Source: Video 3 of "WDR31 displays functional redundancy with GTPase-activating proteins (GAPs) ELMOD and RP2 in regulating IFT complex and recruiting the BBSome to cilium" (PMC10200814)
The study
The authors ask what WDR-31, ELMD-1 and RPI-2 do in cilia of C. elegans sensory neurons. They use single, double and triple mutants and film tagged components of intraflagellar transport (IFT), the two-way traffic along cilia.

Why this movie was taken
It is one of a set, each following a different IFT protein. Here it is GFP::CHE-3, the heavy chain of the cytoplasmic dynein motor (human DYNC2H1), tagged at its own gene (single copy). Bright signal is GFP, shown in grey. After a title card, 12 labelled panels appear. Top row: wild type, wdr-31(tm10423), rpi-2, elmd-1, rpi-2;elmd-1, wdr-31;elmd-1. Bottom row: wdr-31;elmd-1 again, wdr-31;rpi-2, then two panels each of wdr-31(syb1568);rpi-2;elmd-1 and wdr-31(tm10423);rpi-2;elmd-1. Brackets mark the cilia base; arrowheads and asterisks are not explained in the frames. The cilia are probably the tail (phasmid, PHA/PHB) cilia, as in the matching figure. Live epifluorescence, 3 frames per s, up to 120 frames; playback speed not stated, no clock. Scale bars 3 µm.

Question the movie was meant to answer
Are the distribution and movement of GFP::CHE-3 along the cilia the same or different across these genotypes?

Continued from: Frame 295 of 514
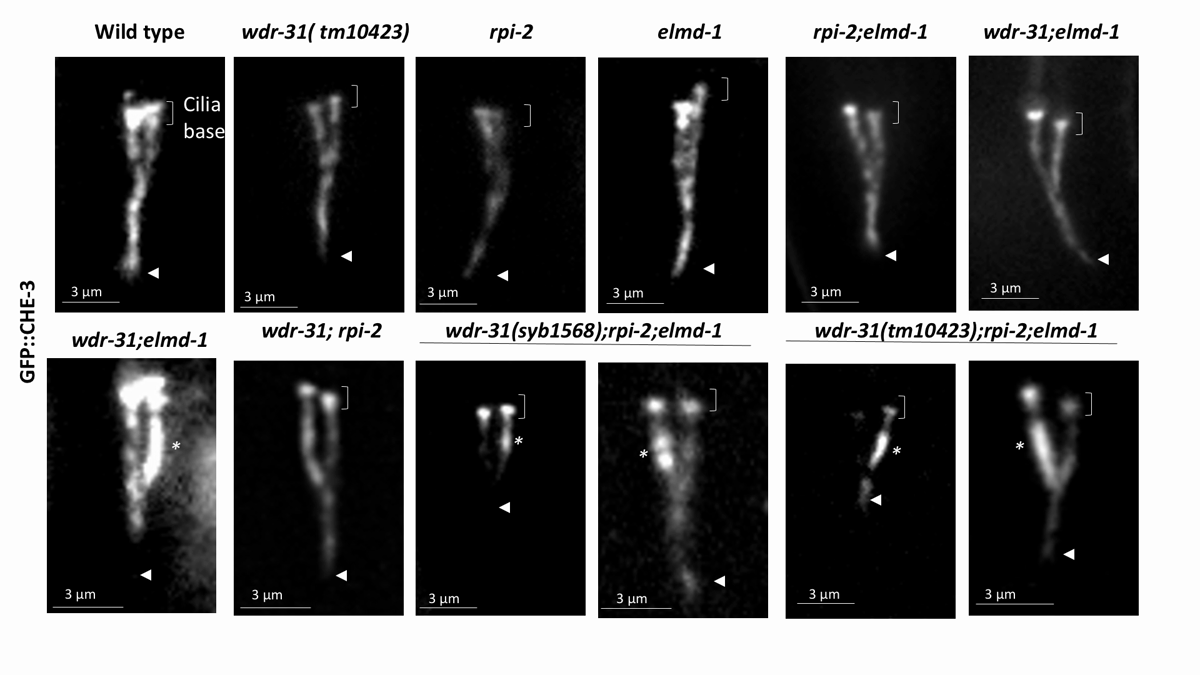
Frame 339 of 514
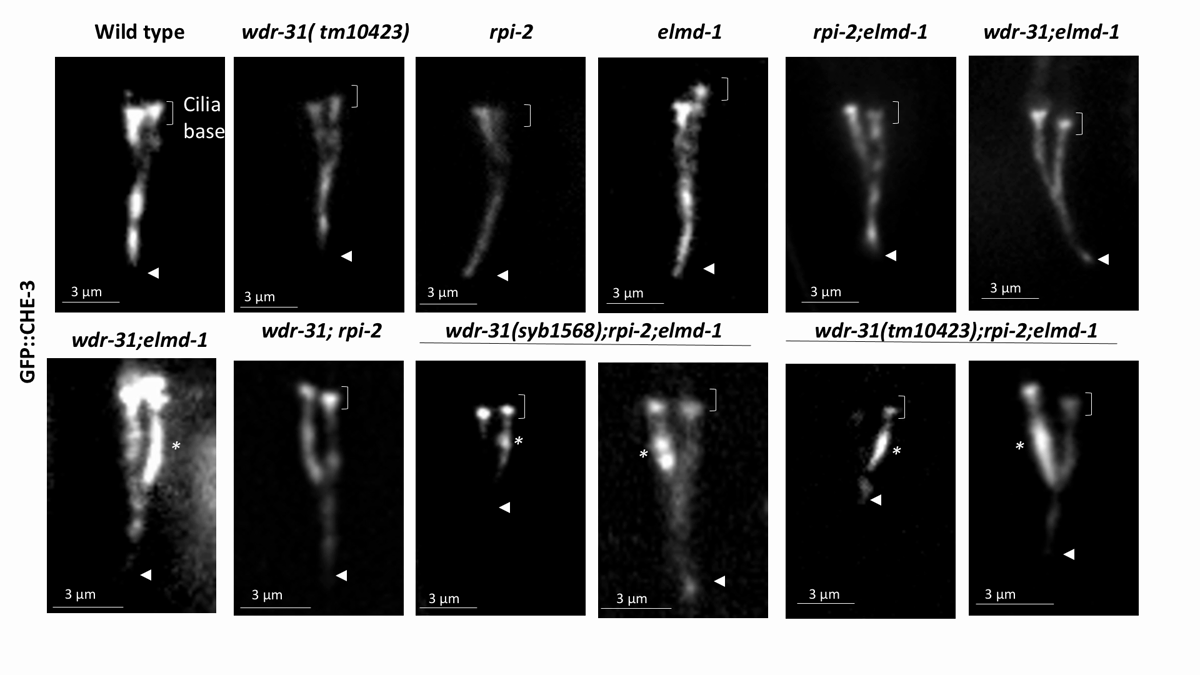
Dynein-2 leaves a ciliary base as one outbound train in wdr-31;rpi-2. A CHE-3 bead separates from the brighter base and can be followed image by image along that cilium, advancing about 2 µm to lie beside the partner's dense segment near the point of convergence. At the stated imaging rate this is about 0.5 µm/s, somewhat slower than outbound dynein in the middle segment of wild-type cilia in other work (about 0.8 µm/s, PMC3112216). Dynein can thus still load and leave without WDR-31 and RPI-2.

The short syb1568 triple shows the clearest passage at a pool. The pool brightens, CHE-3 extends from its distal side, and a patch then detaches and moves about 2 µm outward before fading, while a compact spot remains at the marked site. Dynein therefore leaves the pool outward, either in a train that passed through or in one launched from the stock held there. This favours slowed passage with exchange over a sealed block.

The other triple-mutant pools persist, and the longer syb1568 tip again brightens briefly as signal arrives. The wild-type changes repeat earlier footage.

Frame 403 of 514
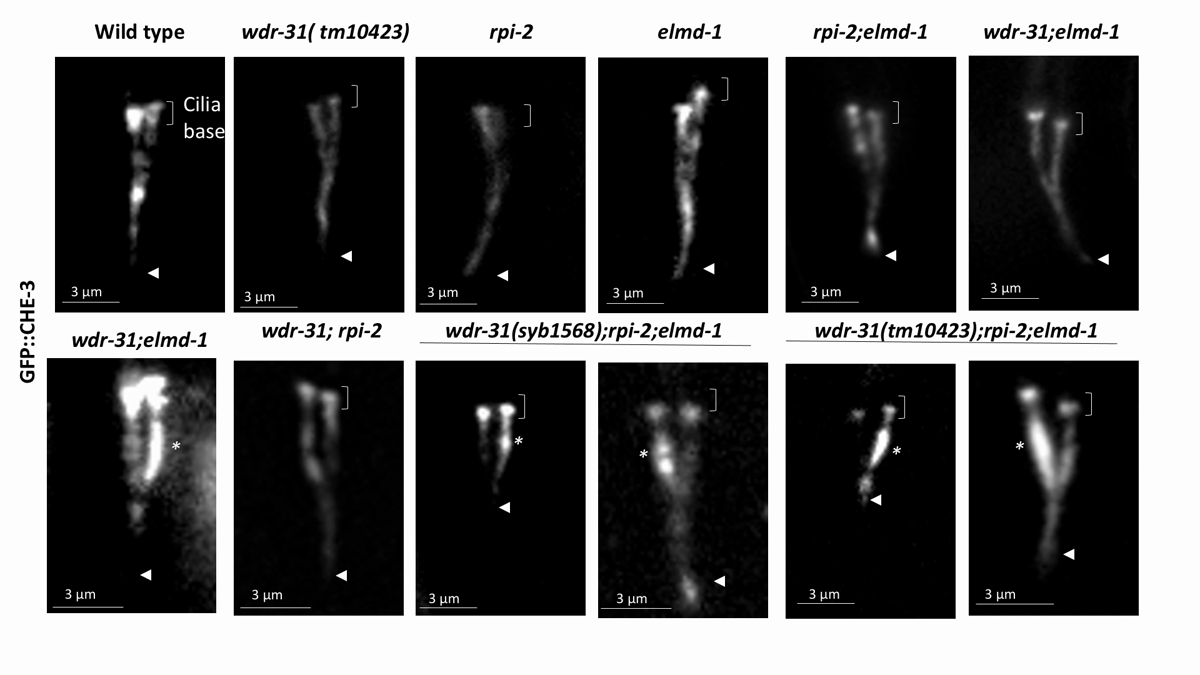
Dynein-2 completes a run from base to distal shaft in wdr-31;rpi-2. The CHE-3 bead on the weaker cilium crosses the point of convergence and advances more than 2 µm farther into the shared shaft before dispersing, while the brighter cilium's dense segment beside it stays put.

In the longer syb1568 triple, tip CHE-3 flickers weakly and then builds into a broad, bright spot late in the interval, while the marked pool stays in the proximal shaft. Arrival by either cilium, perhaps with slow turnaround, would produce this, though focus could contribute.

The short syb1568 pair and both tm10423 triples return abruptly to their opening images; these are clip restarts that undo bleaching, rather than dynein bursts. The earlier scarcity of CHE-3 beyond the short syb1568 pool was therefore partly bleaching, but that pair's signal still ends early. The tip emptying and refilling in rpi-2;elmd-1 repeats earlier footage and adds no new cycle. Every marked pool persists.

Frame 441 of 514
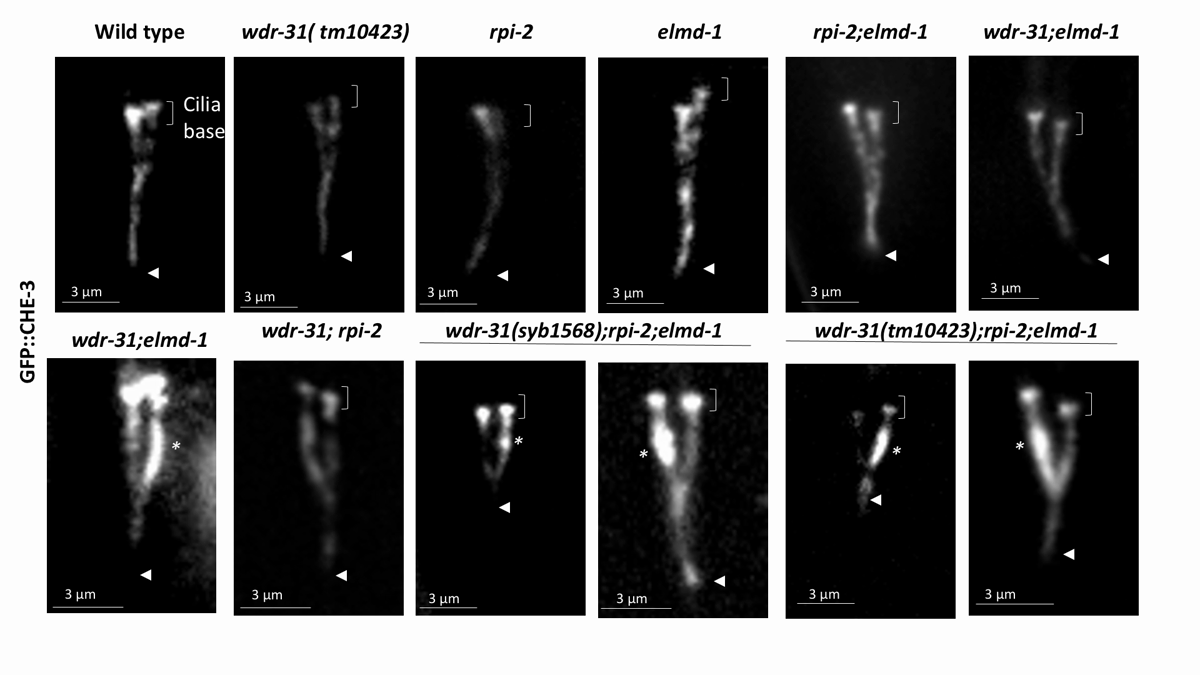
Dynein-2 leaves the base of the weaker wdr-31;rpi-2 cilium in successive outbound beads that advance toward the partner's dense segment, and a CHE-3 block later stands near the tip beyond a depleted stretch. Delivery to the distal cilium therefore continues in this double mutant, although the tip block could also include motors leaving after turnaround. The brighter cilium's dense segment before convergence still has not moved.

The longer syb1568 triple and rpi-2;elmd-1 brighten abruptly from base to tip as both return to their opening images, so these are clip restarts. The syb1568 pool is already present at its start, its two lobes now hidden by near-saturation, and the tip also holds CHE-3. Dynein retention and delivery to that tip therefore already coexisted when filming began.

Rpi-2;elmd-1 again loses tip CHE-3 as its shaft beads, and elmd-1 again opens and refills a CHE-3-poor break, but both repeat earlier footage and should not be counted as independent. All marked pools persist.

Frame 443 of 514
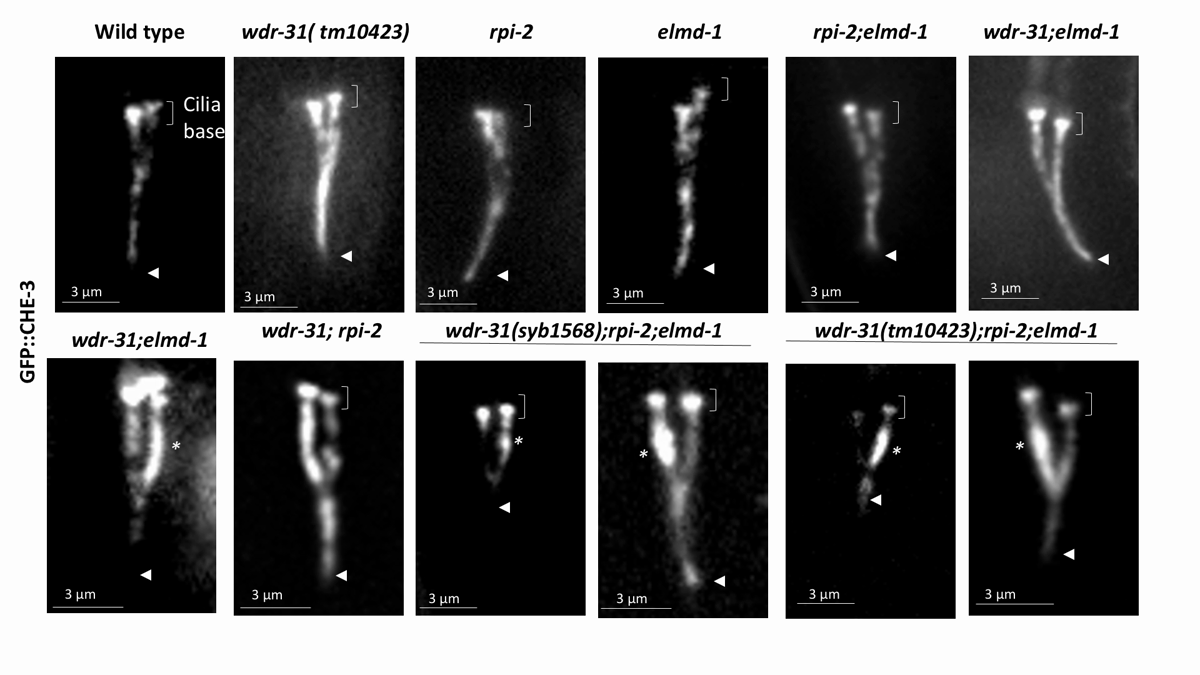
Dynein-2 did not surge into any cilium here. In wdr-31(tm10423), rpi-2, the top-row wdr-31;elmd-1 and wdr-31;rpi-2, CHE-3 brightens together from base to tip within a single frame, and all four pairs return to their opening images. IFT carries motors progressively along the axoneme and cannot fill four unrelated cilia pairs at once, so these are clip restarts that undo bleaching.

The fresh signal is still informative. Wdr-31 and wdr-31;elmd-1 cilia hold CHE-3 almost continuously to the tip, without an isolated mid-shaft pool, so the weak distal signal just before was largely bleaching rather than poor delivery. Rpi-2 has a sparser middle shaft but a well-supplied distal one. In wdr-31;rpi-2, one cilium carries much more proximal CHE-3 than its partner, and its dense segment before convergence held its place throughout the clip, so mild retention is possible there even though the shared distal stretch is filled. What follows in these four panels is repeated footage, not independent evidence.

The triple-mutant pools remain in place, with no resolvable transport over this short interval.

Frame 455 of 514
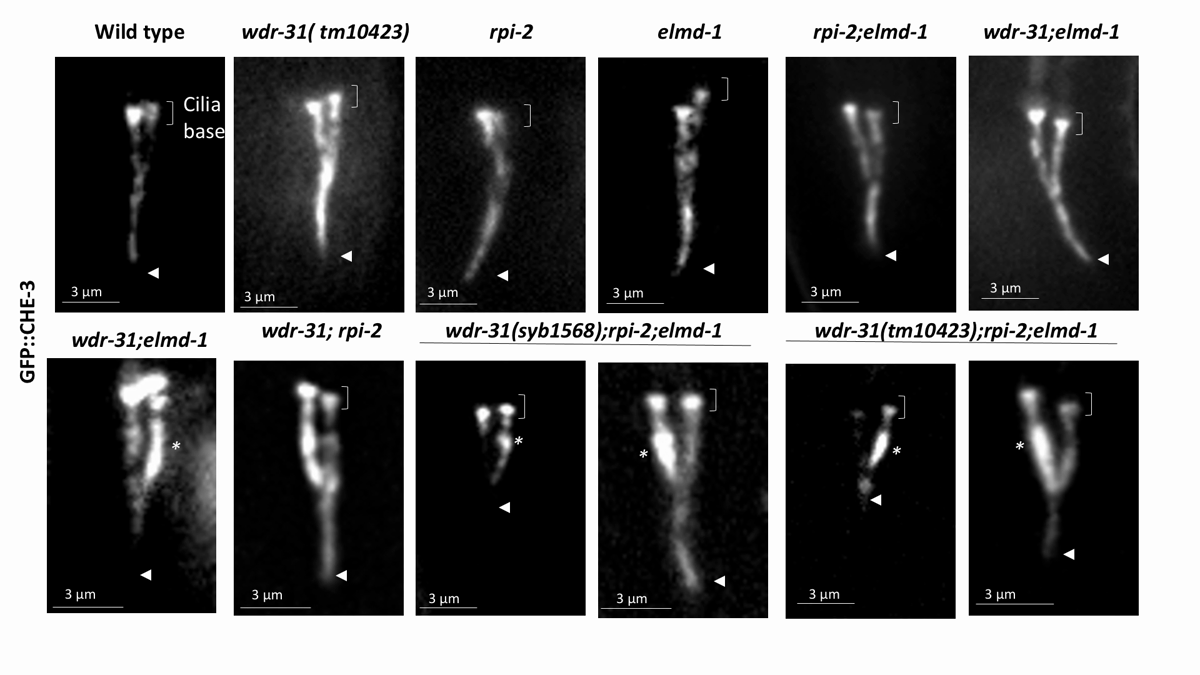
Dynein-2 rides outward along the weaker wdr-31;rpi-2 cilium. A CHE-3 bead moves about 1 µm tipward, toward where the pair converges, while new CHE-3 appears behind it, as expected if trains leave the base in succession. This is the opening footage again, so it is the same train already followed, and the top-row wdr-31;elmd-1 shafts turning from smooth to beaded are likewise a repeat.

The triples also repeat earlier footage. In the short syb1568 triple, the marked pool draws out along the shaft and then recondenses at the same site, which fits exchange at a local holding site. In the longer one, compact tip CHE-3 becomes an elongated distal stretch because an outbound patch, which has travelled from the point of convergence, joins the tip from behind. This is delivery, not dynein spreading back after turnaround. The pool in that pair, like those in both tm10423 triples, does not travel.

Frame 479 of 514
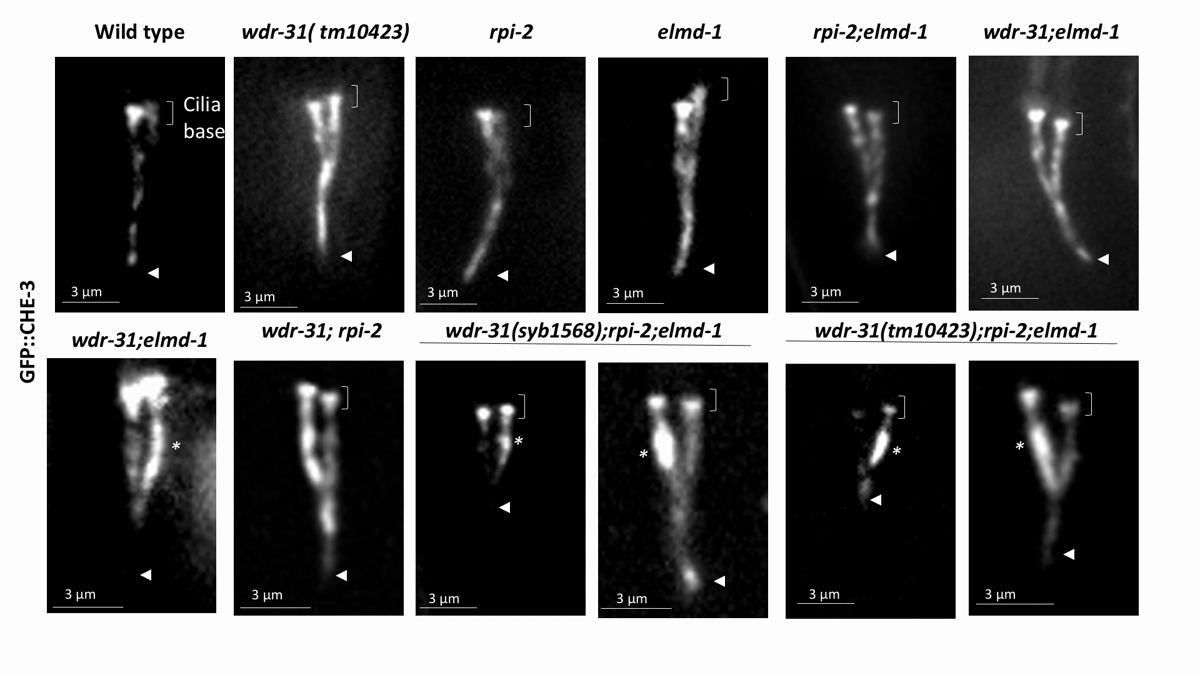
Dynein-2 enters the shared distal stretch of the wdr-31;rpi-2 cilia, where the outbound CHE-3 bead brightens just beyond the point of convergence and keeps advancing while the tip beyond it stays dim. This is the dense patch noted early on, shown again: a cluster of trains on its way to the tip.

In the short syb1568 triple, CHE-3 in the unmarked cilium pinches off from its base as a bead that advances about 1 µm tipward. Dynein can therefore still leave the base in triple mutants, which favours a defect within the shaft over failed entry. The marked pool stays behind in its partner.

In the longer syb1568 pair, the elongated distal CHE-3 condenses into a compact tip spot as the outbound patch completes its arrival, while the pool holds. Wild-type shafts again bead with a gap before the tip, also repeated footage.

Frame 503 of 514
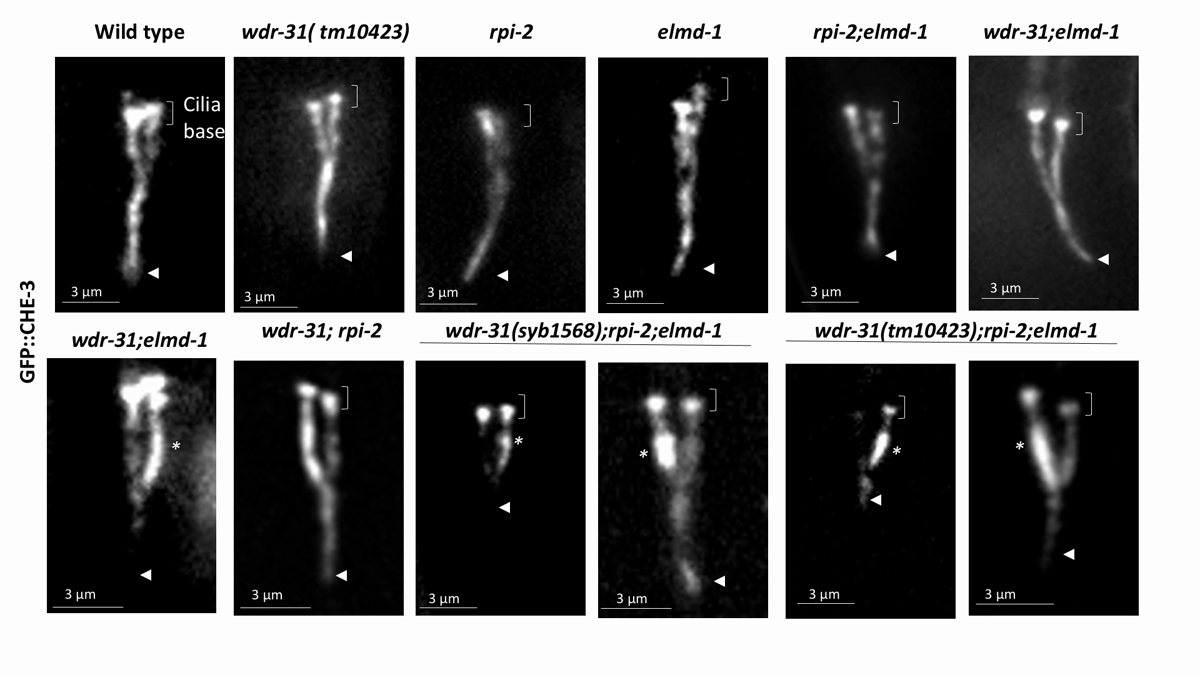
Dynein-2 runs on outward through the shared distal shaft of wdr-31;rpi-2. The CHE-3 patch beyond the point of convergence travels almost to the tip and evens out, so it was a passing cluster of trains; this is the early dispersal shown again. The dense segment in the brighter cilium stays behind.

Wild-type CHE-3 thins through the middle shaft, leaving a short distal block. Both cilia then fill from base to tip at once, far faster than IFT could deliver motors, as the clip restarts again. The fresh signal shows dynein along the whole wild-type shaft with no isolated pool, so the gaps before it were exaggerated by bleaching.

In the longer syb1568 triple, the compact tip spot dims and spreads while a weak patch appears mid-shaft, again in repeated footage. Some dynein may be returning from the tip, though new outbound trains or focus could look similar. Its proximal pool and those in the other triples stay put, again pointing to local retention. Whether outbound or returning dynein is held there remains unresolved.

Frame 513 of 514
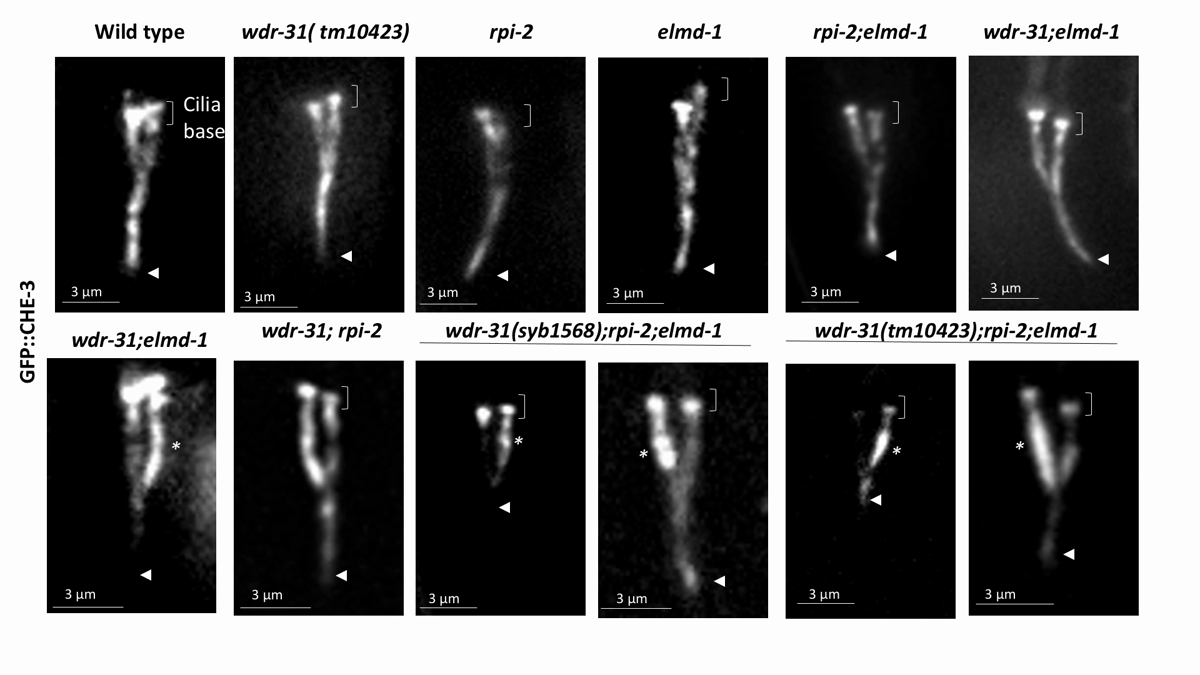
Dynein-2 is regrouping along the rpi-2 shaft. CHE-3 thins just beyond the base while the distal stretch stays filled, and the proximal edge of that stretch lies farther tipward, as trains move outward with few close behind. This is repeated footage from before the large mid-shaft gap seen earlier. In wdr-31;rpi-2, CHE-3 gathers again just beyond the point of convergence, so the shared shaft keeps receiving and dispersing dynein, while the brighter cilium's dense segment stays.

In the longer syb1568 triple, the marked pool begins to show its two lobes again as it fades from saturation, without travelling, and tip CHE-3 becomes more compact. The short syb1568 pool thins without clearing, and both tm10423 pools hold.

The movie therefore ends with persistent shaft retention in every triple, in one of two wdr-31;elmd-1 examples and, more mildly, in one wdr-31;rpi-2 cilium, despite continued entry and outbound movement. Together, this supports overlapping roles in dynein passage, but does not show whether outbound or returning motors stall.

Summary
Sensory neurons maintain their cilia by IFT. In earlier work, kinesins carry dynein-2 outward as cargo, and it drives the return from the tip. Here CHE-3 reached the shaft in every genotype from the first panels (frame 79). Outbound trains can be followed in singles, doubles and triples: a wdr-31;rpi-2 bead ran from the weaker cilium almost to the tip (79–131) and another from the base far into the shared shaft (304–376); a large rpi-2 cluster left the base and reached the distal end (156–243); and an rpi-2;elmd-1 train built a tip spot (207–238). The triple mutants held dense proximal-to-middle pools throughout, as did one of two wdr-31;elmd-1 examples; one wdr-31;rpi-2 cilium kept a milder dense stretch. No pool travelled away. Trains still reached the longer syb1568 tip (109–127, 190–229), at least partly along the unmarked partner, and CHE-3 left the short syb1568 pool outward (309–321). All clips except the bottom-row wdr-31;elmd-1 one restart between 248 and 442 and then repeat exactly, so later events are not independent. Each recorded image fills about three movie frames, so nine frames are probably about 1 s at the stated rate; that unlooped clip updates half as often.

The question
The movie answers this partly. Distribution clearly differs: all four triple-mutant examples and one of two wdr-31;elmd-1 examples retain CHE-3 in the shaft, whereas the single mutants and rpi-2;elmd-1 broadly resemble wild type, and wdr-31;rpi-2 does so apart from one CHE-3-rich cilium. The pools persist through each clip's own bleaching; their return at restarts is only repetition. Outbound movement continues in all genotypes, including unmarked triple-mutant cilia and beyond the pools, with no obvious slowing in the triples. Return movement is much harder to resolve at this imaging rate, so a return defect is neither shown nor excluded. Most pools are saturated for much of their clip, which hides traffic inside them. With one or two examples per genotype, penetrance is unknown. Kymographs from many worms, imaged faster and below saturation, would settle this.

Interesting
1. The marked pool is confined to one cilium of the pair while its partner carries less CHE-3 and still launches trains (syb1568, 190–229). PHA and PHB might differ in their need for these proteins, or retention may be random. The asymmetry is clear; its cause is a guess. PHA- and PHB-specific markers would test it.

2. Dynein can leave a pool outward: at the short syb1568 site a patch detaches and moves about 2 µm tipward while a compact spot remains (309–321). The pool may be a slow zone that trains pass, or a stock that launches them. Confidence is good for the movement, low for the mechanism. FRAP or single-molecule tracking would test it. The two lobes of the longer syb1568 pool emerge as it bleaches below saturation, so they do not show rearrangement.

3. One example of each triple has CHE-3 for only about 5 µm, while its sibling example extends farther. The cilium could be short, or its distal part dynein-poor; in the short syb1568 pair an early outbound bead reaches about 5 µm and no farther (92). In companion movies of the tm10423 triple, IFT-140 is weak and mostly near the bases, while OSM-6 collects beyond the convergence and at the tip, so train components may separate. Confidence is low. Co-imaging tubulin or membrane with CHE-3 and an IFT-B protein would separate these.

